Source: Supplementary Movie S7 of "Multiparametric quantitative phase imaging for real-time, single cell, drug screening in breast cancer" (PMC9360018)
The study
The authors use quantitative phase imaging (QPI), a label-free method that measures the phase shift of light through a cell and converts it to cell mass, to follow how individual cultured breast cancer cells or small clusters respond to cancer drugs in 96-well plates.

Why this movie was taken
It is a single-cell example from a drug-treated well, to go with similar movies of solvent (DMSO) controls. It shows one human MDA-MB-231 breast cancer cell in 2 µM doxorubicin. There is no stain; colour is mass per area (pg/µm², dark blue 0 to dark red about 1.7). The red line is the automatically segmented boundary used to measure the cell's mass. One panel, 10× objective, imaged every 20 min inside an incubator; the printed clock runs from 0 to 72 h. Drug was added about 3 h before imaging began. Scale bar 20 µm.

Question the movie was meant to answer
What happens to the mass, shape and appearance of an individual cell over three days in the drug, and when do any changes occur?

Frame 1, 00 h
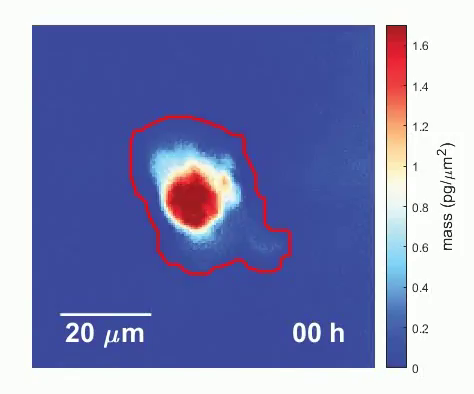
This is a single MDA-MB-231 cell, from a triple-negative, mesenchymal-like breast cancer line that normally crawls, spreads on plastic, accumulates protein and other dry mass through its cycle, then rounds up and divides. Doxorubicin enters the nucleus, intercalates into DNA and traps topoisomerase II on broken strands, blocking replication and transcription. This line carries mutant p53, so it lacks a normal p53-p21 arrest; from other work, doxorubicin stalls it at G2/M and higher doses push it into apoptosis (PMC8124300). The movie tests which course this cell takes, and when, by tracking dry mass, which levels off if growth stops and falls if contents are lost.

About 3 h into exposure, the cell is intact and still attached, but only partly spread. Most of its mass sits in a thick mound about 12 µm across, probably the nucleus with surrounding cytoplasm, at or above the top of the scale, so changes inside it could be hidden. Thinner cytoplasm fans out on one side, a small lobe bulges from the flank, and a very faint extension seems to reach away from the body within the loose segmented outline. Nothing here yet indicates death; the compact shape could reflect incomplete spreading, cell-cycle stage or early drug stress, and one frame cannot separate these.

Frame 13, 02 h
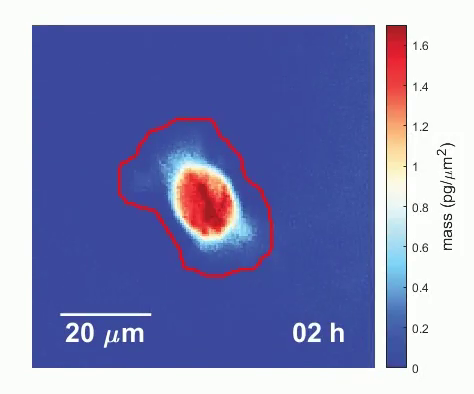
The cell is alive and repeatedly reshaping its edge, with no sign yet of drug-induced death. The flank lobe and faint extension seen at the start did not last: within about the first hour the cytoplasm spread into a broad flap along that flank, then the cell became elongated, with a blunt protrusion at one end. By 2 h it has drawn most of this in, leaving a smooth oval body with short, thin fringes mainly at its opposite ends. Remodelling over tens of minutes is probably driven by actin assembly and myosin contraction, which need energy and an intact membrane. No protrusion lasts, so this looks like probing without stable polarity.

The dense mound is now more elongated, and less of it sits at the top of the scale. Summed over the cell, the mass on the map stays at roughly 260-330 pg with no trend beyond the scatter between views. This is a lower limit, because the thickest part exceeds the scale, but it makes redistribution of cytoplasm likelier than loss of mass. DNA damage may already be accumulating, but nothing here shows it.

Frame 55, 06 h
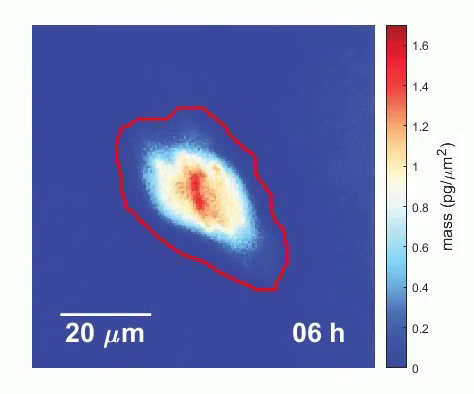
The cell first contracts, then spreads and flattens firmly onto the plastic, so about 9 h into doxorubicin its adhesion and cytoskeleton still work. It pushed out a broad lobe at one end soon after the last view, then pulled it back as the body rounded and thickened by 3 h, with most of the mound at the top of the scale. This was probably a contractile phase rather than mitosis, because a protrusion persisted and no division followed. After a brief extension at 4 h, the body flattened steadily from 5 h into a tapered form roughly 30 µm long, closer to this line's usual spindle shape.

Much of the body now reads about 0.9 to 1.2 pg/µm². Thinning with a larger footprint again favours redistribution over mass loss. Flattening also exposes a narrow, denser central ridge, perhaps nucleoli or a nuclear fold; QPI alone cannot identify it. Spreading does not rule out DNA damage, which can precede visible changes by many hours.

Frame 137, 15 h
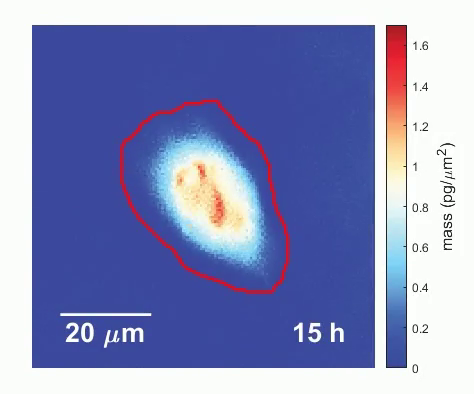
The cell stays alive, attached and undivided through about 18 h of drug exposure, holding its spindle form. It keeps working its edges: the tapered tip lengthens by 11 h, and a faint, ruffle-like sheet fans out briefly from that end at 14 h and is gone by 15 h. Actin-driven protrusion therefore still runs, although no single protrusion is sustained.

The cell passes through another mild contraction and relaxation. Its core thickens to about 1.6 pg/µm² around 10-11 h as the footprint dips from about 460 to 400 µm², then thins to about 1.2 pg/µm² from 14 h while the footprint widens past 500 µm². That pairing fits shifting cytoplasm. Beneath it, total dry mass creeps up by roughly 8%, from about 355 to 385 pg, so the cell is probably still making more than it breaks down.

The single ridge has given way to separate dense patches. They could be nucleoli, which doxorubicin is known to disrupt, but shifting thickness over the nucleus could look the same. Going 15 h without mitosis is compatible with S or G2 arrest, yet still shorter than this line's usual cycle, so it does not establish arrest.

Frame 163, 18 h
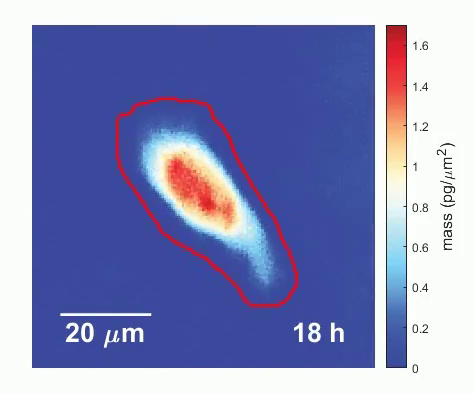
The cell changes from flat and broad to narrow and contracted, while still extending processes, so its motility machinery works about 21 h into doxorubicin. It stays flat through about 16 h, then draws in its flanks during the 17th hour. As the margins narrow, the core thickens from about 1.1 to about 1.4 pg/µm². Total dry mass stays near 390 pg, so this is redistribution, probably through actomyosin contraction, rather than rapid growth.

The tapered end sends out a tail of thin cytoplasm around 17 h, pulls it back within the hour, and extends it again by 18 h. A tail remade and withdrawn within an hour again looks like probing rather than directed crawling.

The separate dense patches broaden and merge into one thick core as the cell contracts. This weakens the earlier suggestion of nucleolar disruption, since changing thickness over the nucleus could explain them. The cell does not round up or divide, and shows no blebbing or fragmentation; arrest remains possible but unproven.

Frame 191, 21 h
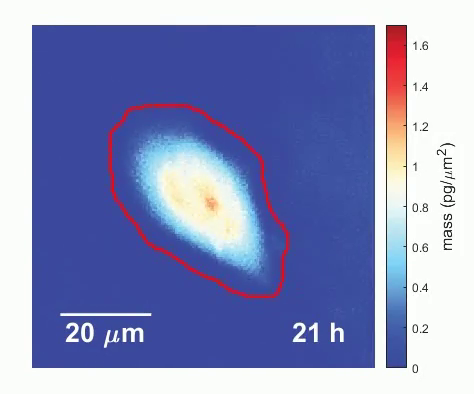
The cell relaxes out of its contracted state and flattens again, so about 24 h into doxorubicin it can still reverse its shape through adhesion and cytoskeletal remodelling. It withdraws the thin tail by 19 h, then broadens across its middle. The core thins from about 1.4 to about 1.0 pg/µm², unevenly, with a brief rethickening late in the 19th hour and the clearest drop between 20 and 21 h. Meanwhile the footprint grows from about 450 to 555 µm² and total dry mass holds at about 390-420 pg, so lower contractile tension and spreading explain the thinning and no loss of dry mass is detectable.

As the overlying cytoplasm thins, the dense patches separate again, and one compact spot keeps nearly the same position within the cell throughout. That persistence partly revives the idea of a real structure, perhaps a nucleolus, but says nothing about whether it is damaged. The cell has still not divided, and shows no blebbing or fragmentation.

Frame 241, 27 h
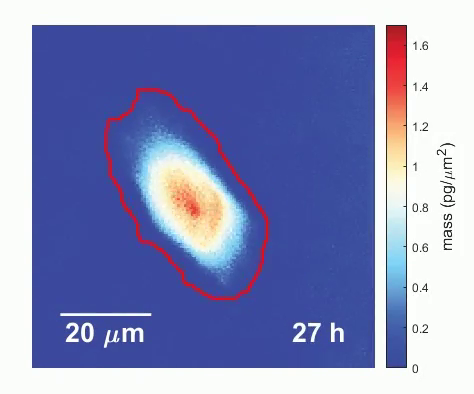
About 30 h into doxorubicin the cell is larger than at the start, still attached and remodelling. It stays flat through about 26 h, covering some 600 µm², its widest so far, then contracts within roughly an hour. By 27 h its flanks have drawn in to about 480 µm² and the core has thickened from about 1.1 to 1.2-1.4 pg/µm², so mass has probably been redistributed by another actomyosin contraction. Faint cytoplasm extends from the blunt end at 24 h and again at 27 h.

Between 6 and 26 h total dry mass rose by about 20%, from roughly 360 to 430 pg, so the cell kept growing in the drug, although the gain within this interval alone is too small to separate from scatter.

While the cell is flat, the compact dense spot persists from 21 to 26 h, which strengthens the case for a real structure such as a nucleolus. A second patch nearer the tapered end becomes a narrow ridge by 24 h, fades at 25 h and sharpens at 26 h, possibly a nuclear fold or packed perinuclear organelles.

Growth without mitosis for 27 h, approaching this line's usual cycle length, fits the G2/M stall doxorubicin causes in this line (PMC8124300), but does not establish it. The cell shows no blebbing or fragmentation.

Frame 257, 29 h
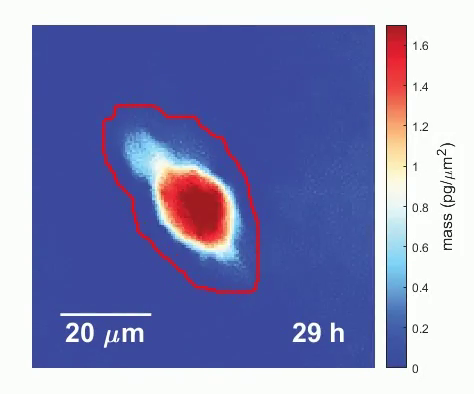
The cell carries the contraction begun near 27 h much further, reaching its most compact state since about 3 h, now roughly 32 h into doxorubicin. The core first thickens around the persistent dense spot and a second ridge along one flank. By 28 h the flanks are drawing in, and by 29 h a body about 20 by 15 µm reads mostly above 1.4 pg/µm², with its centre at the top of the scale. The footprint shrinks as thickness rises, so actomyosin contraction with partial loss of adhesion probably explains this better than rapid growth.

The cell keeps a lobe of thin cytoplasm at one end, joined by a narrow neck, and a short fringe at the other. It briefly extends a faint side wisp around 28 h, so the edge is still active. Incomplete rounding leaves three possibilities: another reversible contraction, a delayed attempt at mitosis, or early drug-induced death. No division, blebbing or fragmentation is visible, and saturation now hides the core's internal structure.

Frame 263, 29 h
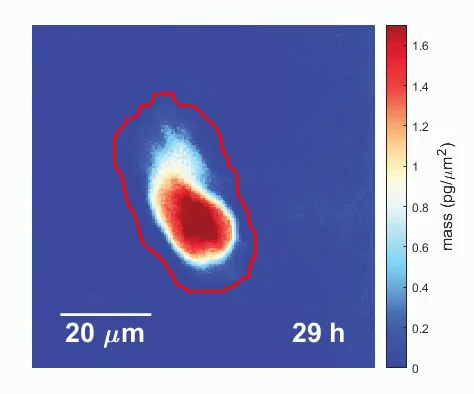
The cell stays contracted but becomes more one-sided, pulling in one end while spreading the other, about 32 h into doxorubicin. It first withdraws the short fringe opposite the lobe, leaving a smooth, rounded end, while the lobe widens into a thin fan with a denser stalk. The narrow neck then fills in: thick cytoplasm at about 1 to 1.4 pg/µm² extends into the base of the fan, and the body lengthens toward it.

The fan was probably pushed out by actin assembly, with contraction at the opposite end then driving cytoplasm forward. This shows front-rear polarity, though whether it moves the cell cannot be told.

Mitotic rounding now looks less likely, because the cell elongates instead of becoming a sphere, but a later attempt is still possible. Active reshaping without blebbing or fragmentation also gives no support for death under way. The core remains at the top of the scale, so neither its internal structure nor a mass change can be judged.

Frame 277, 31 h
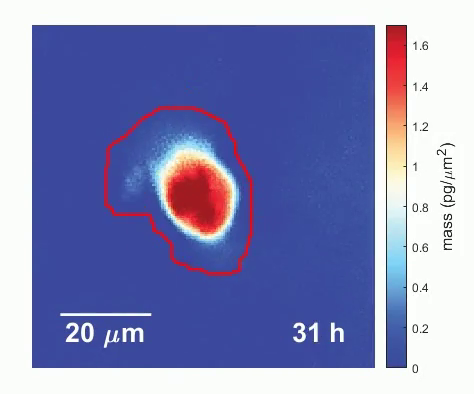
The cell stays contracted, about 34 h into doxorubicin, and cycles one end through protrusion and withdrawal without respreading. It pulls the broad fan back into a short, blunt front, pushes out a tapered lobe, and withdraws most of that as the body rounds around 30 h. A narrow process about 10 µm long then extends and is gone by the latest view, leaving a thin cap and a faint wisp at one flank. Actin assembly followed by loss of adhesion and contraction probably drives each cycle, though 20-min sampling cannot exclude brief, bleb-like bulges.

The processes keep forming at the same end, so the front-rear polarity noted earlier persists, but none is held long enough to become a stable front. The core remains mostly saturated, and its saturated area shrinks and becomes irregular by the end, which could be slight thinning or internal rearrangement rather than mass loss.

About 3 h of compaction with repeated processes still argues against ordinary mitosis. No division or fragmentation is visible, but prolonged poor spreading could reflect drug stress.

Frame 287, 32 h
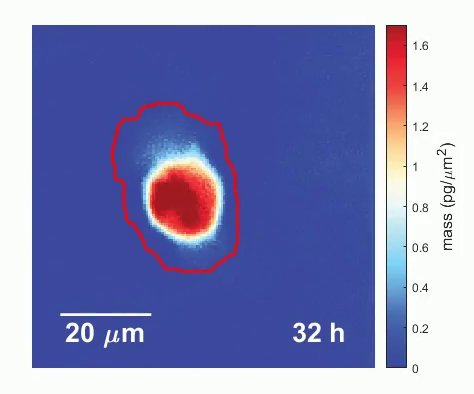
The cell remains contracted about 35 h into doxorubicin and completes another cycle of protrusion and withdrawal, ending rounder than before. It sends a tapered process about 9 µm long, reading roughly 0.4-0.8 pg/µm², from the end opposite its thin cap. It then pulls almost all of this back as the body becomes a compact mound about 15-17 µm across. The cap persists while the faint flank wisp disappears, so the cell probably keeps some contact with the plastic there. Sending the new process from the end opposite the last one fits weak adhesion and unstable polarity better than crawling.

The saturated core enlarges as the process withdraws, then shrinks to an irregular patch again. This reversal makes the similar shrinkage near 31 h more likely a change in thickness or internal arrangement than mass loss.

The rounder outline keeps a delayed mitotic attempt possible, but saturation hides any chromosomes and no furrow appears. Nor is there fragmentation, so drug stress remains a plausible but unproven cause of the poor spreading.

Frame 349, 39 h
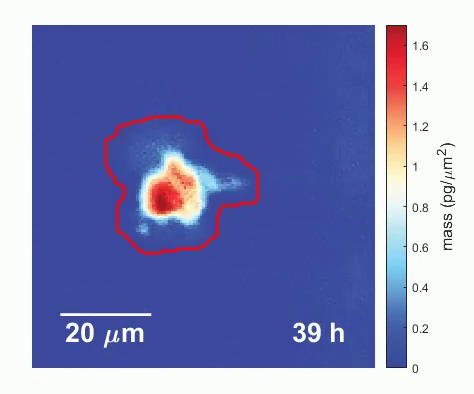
The cell now appears to be dying, about 42 h into doxorubicin, and it loses about half of its dry mass in under 3 h. Through 36 h it stays compact, drawing itself out and then rounding again, with no furrow or division, and still carries at least 420 pg. From about 36 h it shrinks: by 37 h it is about 15 µm across with a knob on one flank, at 38 h its edge is scalloped, consistent with membrane blebbing, and by 39 h the body is angular, with a ragged spike on one flank and a small, apparently separate fragment beside it.

Most of the body has thinned to about 0.9-1.3 pg/µm², leaving one dense region. Unlike every earlier flattening, the footprint shrinks as thickness falls, and the total drops to about 220 pg. Because saturation hid mass before but hides little now, the true loss is at least that. Fragments still visible nearby hold only a small part of it, so the rest probably detached out of view or leaked through a failing membrane.

In other cells given doxorubicin, shrinkage, rounding and loss of surface contact followed by blebbing mark apoptosis, and a steep fall in mass marks membrane rupture or fragmentation (PMC6994697). Without caspase or membrane-integrity markers, other death routes remain possible. The long contraction from 27 h, once read as possibly reversible, now looks more like a prelude to death.

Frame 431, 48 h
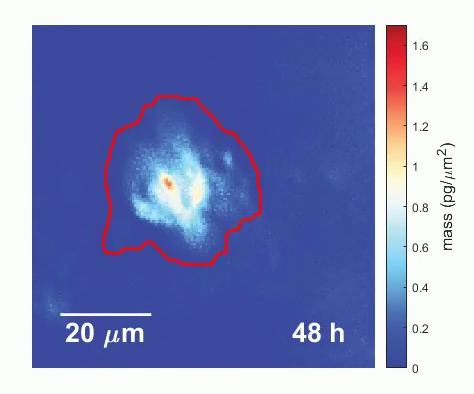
The dying cell passes from a shrunken, largely immobile remnant to final structural collapse, about 48-49 h into doxorubicin. From 40 to 45 h it keeps its angular shape and spike, the protrusion cycles have stopped, and its core eases from near the top of the scale to about 1.4-1.5 pg/µm². Its dry mass holds at about 215 pg, so the heavy loss that came with blebbing has paused. The side process breaks into separate fragments, and a pale bleb-like lobe swells from one end by 43 h.

Between 45 and 46 h the body abruptly collapses into a wide, diffuse patch at mostly 0.4-0.9 pg/µm². The footprint grows from about 220 to 360 µm² while total mass stays at about 210-240 pg, so this step mainly spreads the remaining material rather than releasing it. Active respreading is unlikely, since no smooth leading edge forms; failure of the membrane and cortex fits better, either as secondary necrosis after apoptosis or as the end of a lytic death. The patch then thins without widening and the total slips to about 190-200 pg by 48 h, which fits modest leakage. One spot near 1.2 pg/µm² remains, possibly condensed nuclear material.

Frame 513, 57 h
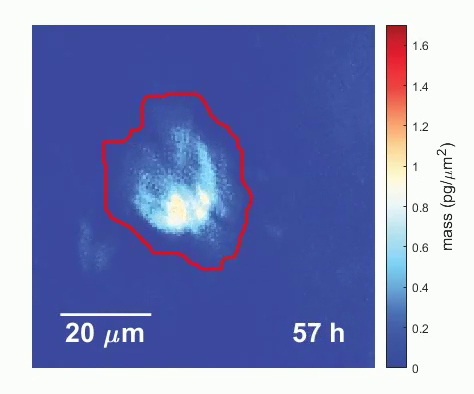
The cell is now a corpse whose remaining contents loosen and settle, about 60 h into doxorubicin. Most of the change comes by about 53 h. The dense spot fades between 48 and 51 h, the loose material and small fragments along one flank thin out, and the remaining mass gathers toward one end as two patches of about 0.8-1.0 pg/µm². Behind them the body thins to roughly 0.2-0.5 pg/µm², leaving a cup-shaped remnant that barely changes through 57 h.

Total dry mass slips only to about 175-185 pg by 49 h and then holds, so nearly all of this is passive collapse and rearrangement rather than continued leakage. The insoluble cytoskeletal and nuclear residue may be what stays on the plastic. The spot's disappearance weakens my suggestion of lasting condensed chromatin, unless that chromatin was dispersed or degraded. No protrusion cycles or respreading return, which supports irreversible death, but apoptosis followed by secondary necrosis still cannot be separated from primary lysis.

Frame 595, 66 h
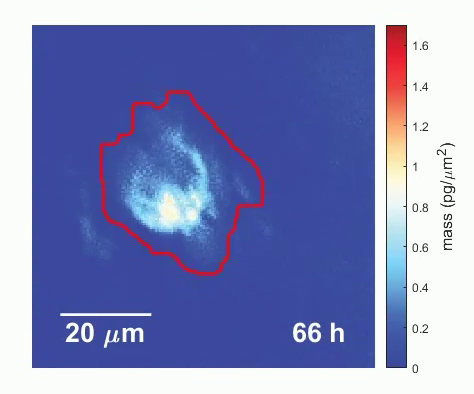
The corpse is almost inert from 57 to 66 h, about 69 h into doxorubicin, so most of the breakdown that QPI can detect seems to be over. The one clear change comes early: a thin inner strand at the open end of the cup fades by 59 h, leaving a single curved rim, probably as loose residue detaches or collapses. After that the rim and the two denser patches keep their places. The patches still read about 0.8-1.0 pg/µm², with only small fluctuations, so any further loss of mass is too slow to judge by eye.

This persistence supports the idea that poorly soluble, perhaps cross-linked, cytoskeletal and nuclear material remains stuck to the plastic, though QPI cannot identify it. The remnant shows no protrusion or respreading. The segmented boundary bulges to take in faint debris beside the corpse, so its larger area is not cell growth.

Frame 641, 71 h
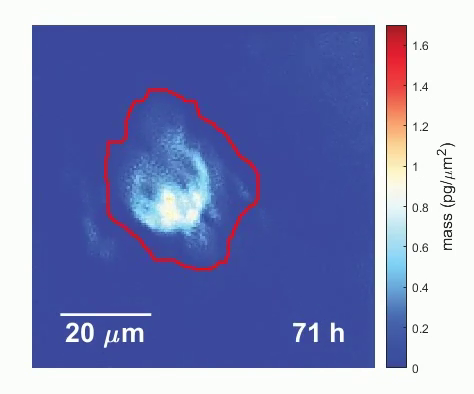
The corpse stays inert to the end of this stretch, about 74 h into doxorubicin. The cup-shaped rim and the two denser patches hold their places, and a brief rise to about 1.1 pg/µm² in the larger patch near 70 h reverses within an hour, so it is not regrowth. With no protrusion, respreading or steady thinning for over 10 h, and total dry mass level at about 180 pg, what remains is probably insoluble residue stuck to the plastic.

Over the movie, the cell kept remodelling and slowly growing for about a day, contracted without respreading from about 27 h, lost about half its mass as it shrank and blebbed between 36 and 39 h, and collapsed between 45 and 46 h, after which its mass fell only slightly and was level from about 49 h. It never divided, which fits a block before mitosis, but its starting cycle stage is unknown. The delay fits accumulating DNA damage better than immediate toxicity, though one unlabelled cell cannot prove the drug caused the death or identify its pathway.

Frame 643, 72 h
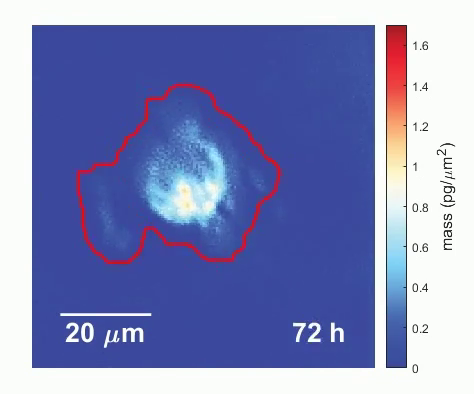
The corpse remains inert at the end of the movie, about 75 h into doxorubicin. The two dense patches still read about 0.9-1.0 pg/µm² and the curved rim keeps its form, so the residue shows no further breakdown, respreading or recovery that can be judged by eye.

The remnant has not crawled: it and the faint debris on both sides shift together by about 4 µm, keeping their spacing. This happens as the boundary takes in debris along one flank, so the view is probably recentred on the segmented object, and movement across the plastic cannot be read from this movie. The larger segmented area is likewise not growth, and any mass measured there would include material that may not belong to this cell.

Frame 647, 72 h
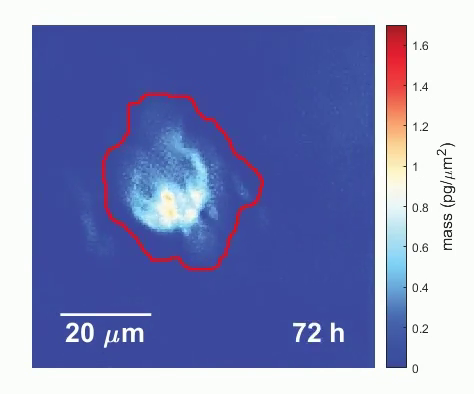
The corpse stays inert in this last view, about 75 h into doxorubicin, with no sign of recovery or further breakdown. The two dense patches still read about 0.9-1.0 pg/µm² and the curved rim is intact; it looks slightly crisper, but this is too small to count as a gain or rearrangement of mass.

The segmented boundary lets go of the debris along one flank, and the remnant and debris shift together by about 4 µm, roughly undoing the previous shift. This reversal strengthens the view that the image is recentred on whatever is segmented, so the remnant has not moved. The smaller outlined area is likewise not shrinkage, and a small drop in measured mass at this step would probably reflect excluded debris rather than renewed leakage. The debris could be this cell's own shed fragments or unrelated material, so the remnant's final dry mass depends partly on where the boundary falls.

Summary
An adherent MDA-MB-231 cell uses actin assembly, adhesion and myosin contraction to spread, probe and contract. Doxorubicin breaks DNA by trapping topoisomerase II; this line lacks a normal p53 arrest, so damage can build up for many hours before its effects show. Here the drug was on about 3 h before clock 0. From 0 to about 27 h the cell stayed attached and repeatedly switched between flat spindle and compact forms. Thickness rose as the footprint shrank, and the reverse, so most of these changes were redistribution of mass. Beneath them it grew slowly, from about 360 pg at 6 h to 430 pg at 26 h. From about 27 h it contracted and did not flatten fully again, though it cycled processes in and out. Between 36 and 39 h it shrank, blebbed, shed fragments and lost about half its dry mass. Between 45 and 46 h the remnant collapsed into a thin, diffuse patch with little change in total mass, then slipped to about 180 pg by 49 h. The residue rearranged until about 53 h and then barely changed to 72 h. It never divided.

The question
The movie answers this clearly for shape, timing and the main mass loss. The cell looks viable and active at 0 and 18 h, is persistently compact at 31 h, shows blebbing and fragments at 38-39 h, collapses at 45-46 h, and is a cup-shaped remnant at 57 and 72 h. Total mass on the map rises about 20% between 6 and 26 h, falls from at least 420 to about 220 pg between 36 and 39 h, and ends near 180 pg, scattering by about 5% between views. Values before 4 h and from 28 to 38 h are lower limits, because the core exceeds the scale, so the loss is at least half. The matching solvent-control cell grew faster, by roughly a third between 2 and 17 h, rounded into a smooth disc and divided by about 19 h, which this cell never did. One treated and one control cell cannot prove the drug was the cause, and because the view follows the cell, crawling cannot be judged.

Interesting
The cell stayed contracted for about 9 h before it began losing mass, while still sending out processes. The dividing control stayed rounded for only about 1 h and as a smooth disc, so ordinary mitosis is unlikely; early loss of adhesion, raised contractility or an aborted attempt at mitosis remain possible. The phase is clear; its cause is uncertain. Label histone H2B and a focal-adhesion protein, and add a ROCK inhibitor to see whether death is delayed.

The steep mass loss came with shrinkage and blebbing, about 7 h before the collapse, and visible fragments hold only a small part of it. In other doxorubicin-treated cells, shrinkage then blebbing marks apoptosis, and steep mass loss marks rupture or fragmentation (PMC6994697). So the membrane here may have leaked by 39 h, or most fragments may have drifted away; apoptosis is favoured with moderate confidence. Follow a caspase-3/7 reporter and a membrane-impermeant dye chosen to avoid doxorubicin's own fluorescence, with and without a caspase inhibitor or, separately, inhibitors of other death routes.

Two dense patches and a curved rim persisted for nearly 20 h after the remnant settled, and about 40% of the peak mass on the map stayed on the plastic. They may be insoluble cytoskeletal or nuclear residue; persistence is certain, identity a guess. Such corpses could also inflate late mass readings. Fix and stain for DNA, keratin and actin, and test whether DNase or a transglutaminase inhibitor changes the residue.

